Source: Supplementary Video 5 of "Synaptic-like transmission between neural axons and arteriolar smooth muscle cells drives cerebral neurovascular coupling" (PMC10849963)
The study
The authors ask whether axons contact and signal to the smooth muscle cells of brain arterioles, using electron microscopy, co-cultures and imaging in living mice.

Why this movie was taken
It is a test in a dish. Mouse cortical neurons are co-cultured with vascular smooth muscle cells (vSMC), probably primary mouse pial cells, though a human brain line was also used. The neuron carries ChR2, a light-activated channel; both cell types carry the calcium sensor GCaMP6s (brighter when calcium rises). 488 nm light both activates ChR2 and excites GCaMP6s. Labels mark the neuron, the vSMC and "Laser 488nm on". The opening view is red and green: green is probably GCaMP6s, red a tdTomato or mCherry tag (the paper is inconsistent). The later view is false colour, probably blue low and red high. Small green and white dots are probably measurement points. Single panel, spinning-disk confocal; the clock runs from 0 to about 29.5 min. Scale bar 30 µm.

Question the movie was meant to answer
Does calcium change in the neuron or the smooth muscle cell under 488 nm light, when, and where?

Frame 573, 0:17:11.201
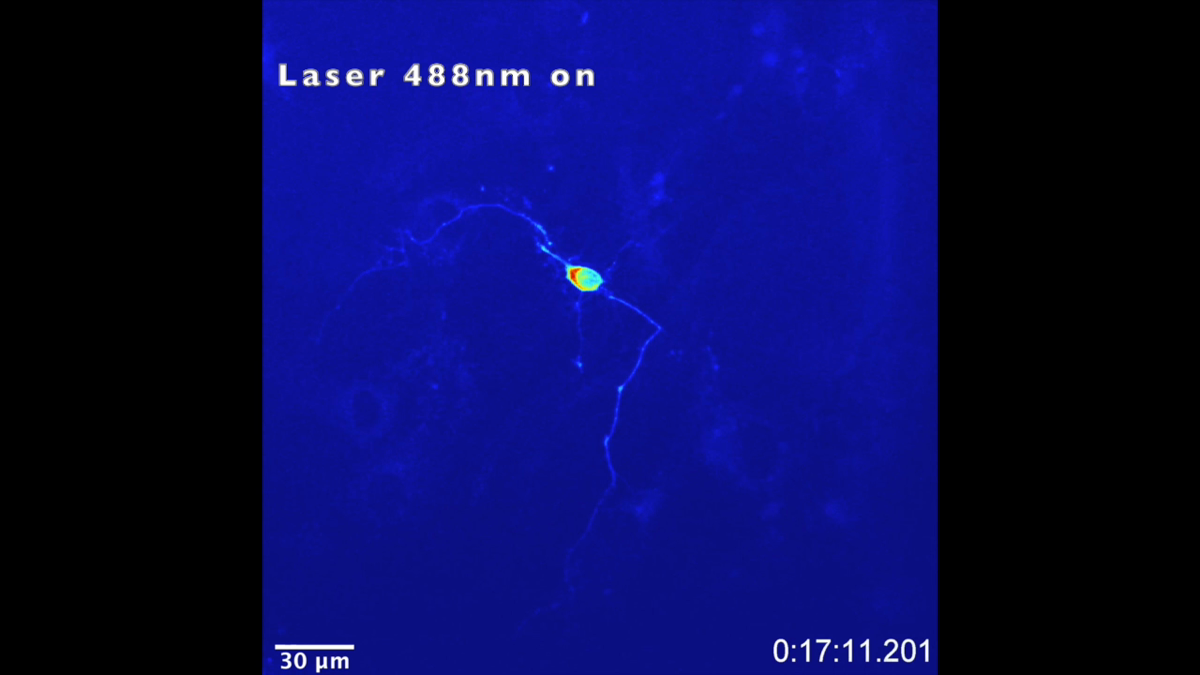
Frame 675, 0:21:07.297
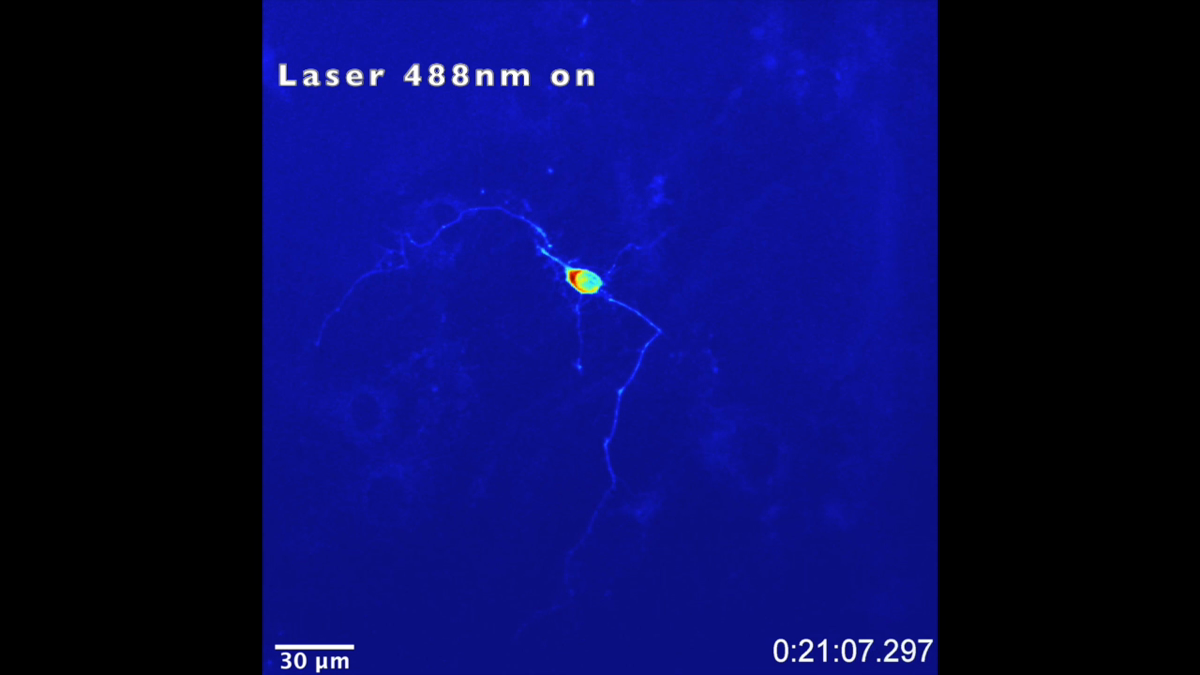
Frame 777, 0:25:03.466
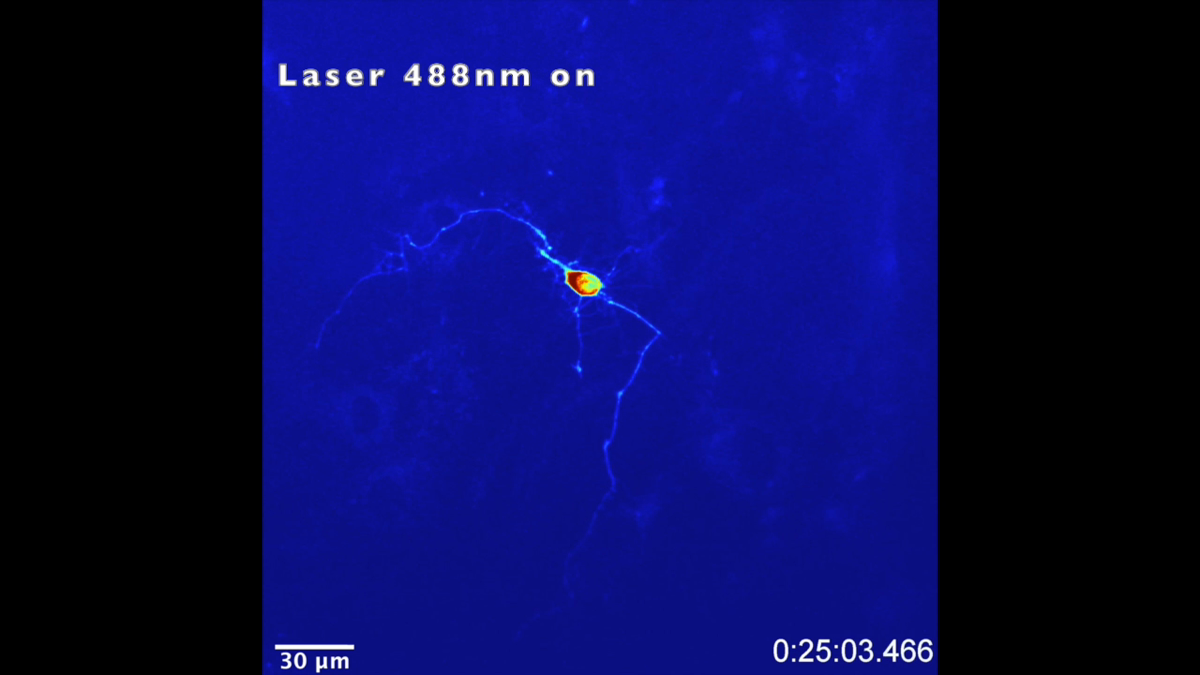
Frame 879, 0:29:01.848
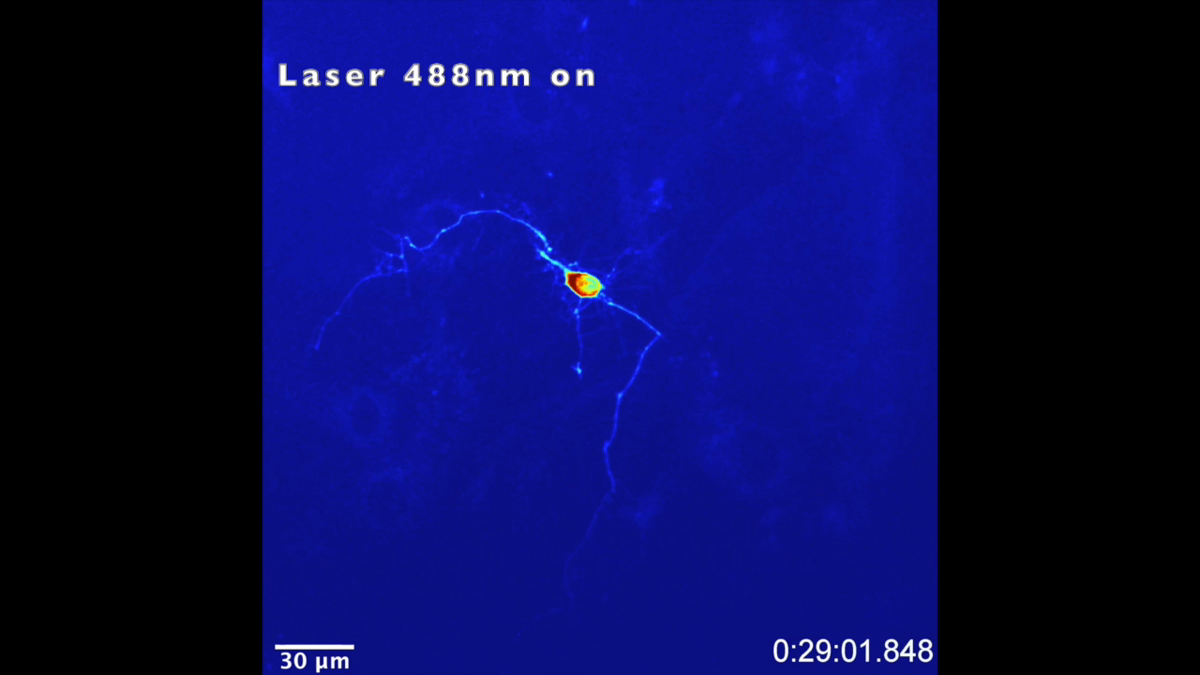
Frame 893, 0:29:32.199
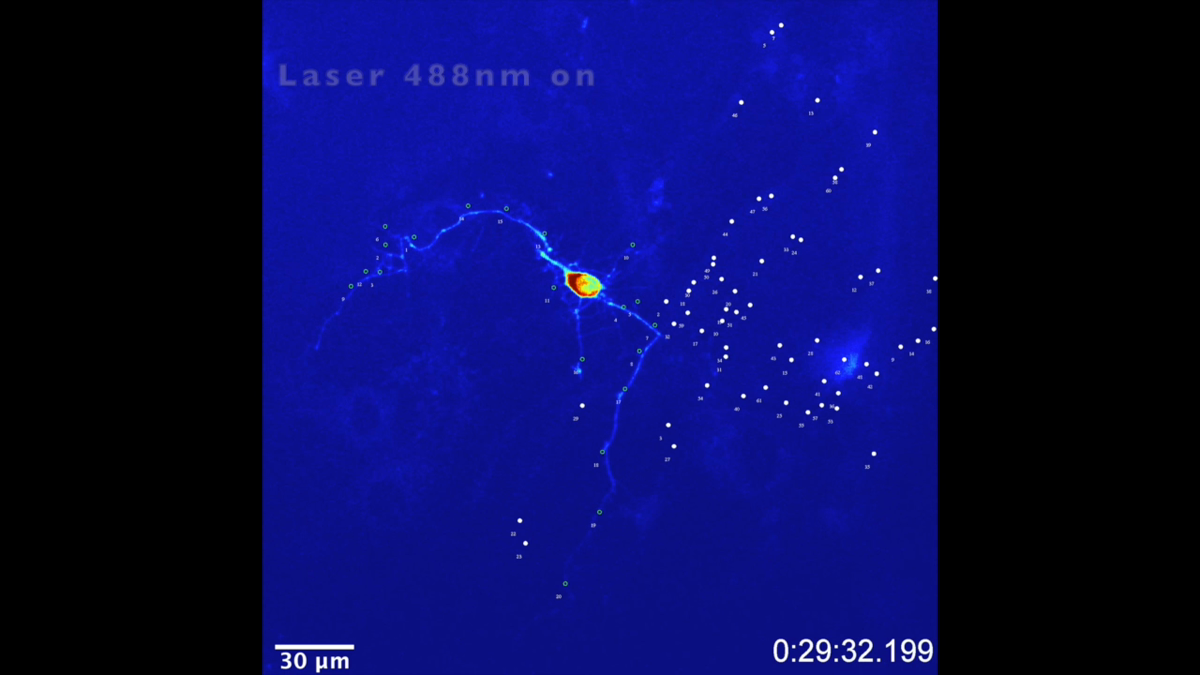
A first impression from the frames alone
Calcium signal builds mainly in the process pointing away from the muscle, while the muscle-contacting neurite changes little. Seen: from about 16 min the longer process becomes steadily brighter, most clearly in its first stretch and at fixed bright points, and it stays bright to 29 min. The neurite reaching the bend returns close to its earlier level between transients. Muscle events become frequent over the same late period. Inference: the rising muscle rate does not track sustained calcium in the one neurite that visibly meets the muscle margin. That fits badly with simple contact-driven release. It fits better with diffusible or accumulating signals, light-driven muscle activity, or brief presynaptic transients missed by sampling every few seconds. Better focus on the longer process could add to the asymmetry.

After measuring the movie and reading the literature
Neuron brightens unevenly; muscle-contacting branch also rises
In one nerve cell under long blue light, the branch away from the muscle brightened most late in the film, but the other branch also brightened up to where it meets the muscle, and its weaker rise farther out lies where neighbouring cells were fading too.

What cannot be settled comes first: the time series has one colour, one plane and one neuron, so calcium, focus and sensor amount cannot be fully separated, and nothing marks which process is the axon.

The first reader saw calcium build in the process pointing away from the muscle while the process meeting the muscle changed little. The late asymmetry is real in the pixels. From about 15 to 28 min all 40 of 40 short bins along the left process brighten by more than a tenth, against 18 of 40 on the right. Far from the soma the left doubles and the right slips to 0.91.

But the muscle-side neurite is not quiet. From soma to bend, 9 of 9 bins rise in that window, by 1.38-fold, and over the whole movie this stretch rises 1.86-fold, against 2.11 on the left. The level at the bend itself climbs throughout. The soma and a third process rise about twofold too. This is a neuron-wide brightening, weaker along the far part of one process.

Is that weakness calcium or optics? All 3 background cells measured on the muscle side lose 28-38% of their contrast in the same window, while those on the left stay near their level. If the neurite suffers the same loss, its far stretch in fact rose 1.26-1.47-fold. That still falls short of the left, and the proximal gap (left/right 1.23) remains. Earlier, the same cells faded while the neurite rose. Neurite widths barely change, and a focus lock was used. So field loss probably adds to the asymmetry but is unlikely to be all of it. A true compartment difference is the leading rival and would be ordinary (PMC6664352); axial shifts can mimic it (PMC7318612).

Muscle events do become more frequent, 9 onsets before mid-movie and 23 after, gradually. The reader inferred that this fits badly with release at the contact. The stretch that reaches the muscle brightens over the same period, so that argument fails there; beyond the bend it is undecided. Two slow rises prove no coupling. Neurite transients do not significantly precede muscle onsets (p 0.10). The test finds large transients placed before 10% of onsets in 80% of runs, so strong frequent coupling is unlikely, but small or fast coupling is untested. Diffusible signals and direct light effects are also untested.

The paper reports muscle event rate and its D-AP5 block (Fig. 4o) and compares axons with dendrites only in vivo (Fig. 5). I found no neurite traces for this dish in what I examined.

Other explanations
1) A real compartment difference in calcium (for example dendrite against axon). For: residual after correction and proximal left/right 1.23. Against: single-wavelength signal, process identity unmarked, one neuron. About 0.45 that it explains most of the late gap.
2) Regional optical loss or bleaching explains most of the gap. For: 3 of 3 muscle-side cells fade, left ones do not. Against: see above. About 0.3.
3) Refocusing onto the left process. For: two left or upper patches gain slightly (1.16, 1.07); thin spiny detail near the soma appears late. Against: the nearest gains are 7-16% while the left process gains 70-105%; ring cells 0.97 and 0.92; widths steady. About 0.15 as main cause, more as contributor.
4) ChR2-EGFP redistribution or sensor change instead of calcium. Title card and Methods put EGFP in the same green channel. Brief transients show GCaMP works but say nothing about the slow rise. About 0.15, overlapping with the others.
5) Light stress of cultured neurons (PMC6946540): known over hours, not shown here; could drive the whole-neuron rise.
6) Release at contacts through brief transients. Several proximal right transients (5.8, 7.9-8.4, 10.1-10.3, 10.9 min) lie near muscle onsets, some after them; circular-shift test p 0.10 from soma to bend, 0.15 beyond, 0.56 left. Injecting large transients before 10% of 30 onsets was detected in 80% of runs, before 25% in all. Strong, frequent coupling is therefore unlikely; weak, small or sub-5-s coupling is untested.
7) Diffusible or accumulating signals, or direct light action on muscle: no test possible in this movie. D-AP5 block in Fig. 4o argues against light acting independently of NMDA receptors.

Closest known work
Nearest: PMC10849963 (source; opened by passage): same preparation; reports muscle event rate in the dish and compartment-specific stimulation in vivo, not unequal slow rises in one neuron. PMC6664352 (review; opened by passage): axonal, dendritic and somatic calcium can differ and GCaMP6 is non-linear, so unequal compartment signals are of a known kind; no co-culture or prolonged ChR2 drive in the passages read. PMC7318612 (opened by passage): micron axial shifts alter apparent activity of small structures and need an inert marker; two-photon in mice, not a dish. PMC6946540 (opened by passage): blue light harms cultured cortical neurons through the medium over hours. PMC7642238 and PMC12831606: search abstracts only. Left as new: only the unequal late rise in this one neuron, of uncertain cause.

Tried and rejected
My first draft called the asymmetry largely an artefact; a check went against that and it is withdrawn. First colour inversion crop missed the panel. Whole-movie correction by reference cells: right distal 1.28 to 3.77 depending on the cell, so no exact value is claimed. Profile width as focus test: little change. Luminance kept for ordering only. Neurite-to-muscle timing: not significant; power checked only for large injected transients. A muscle wave at 48.7-53.1 s precedes the fade-in of the 'Laser on' caption at frame 153; captions are edits and 488 nm also images GCaMP, so nothing is built on it.

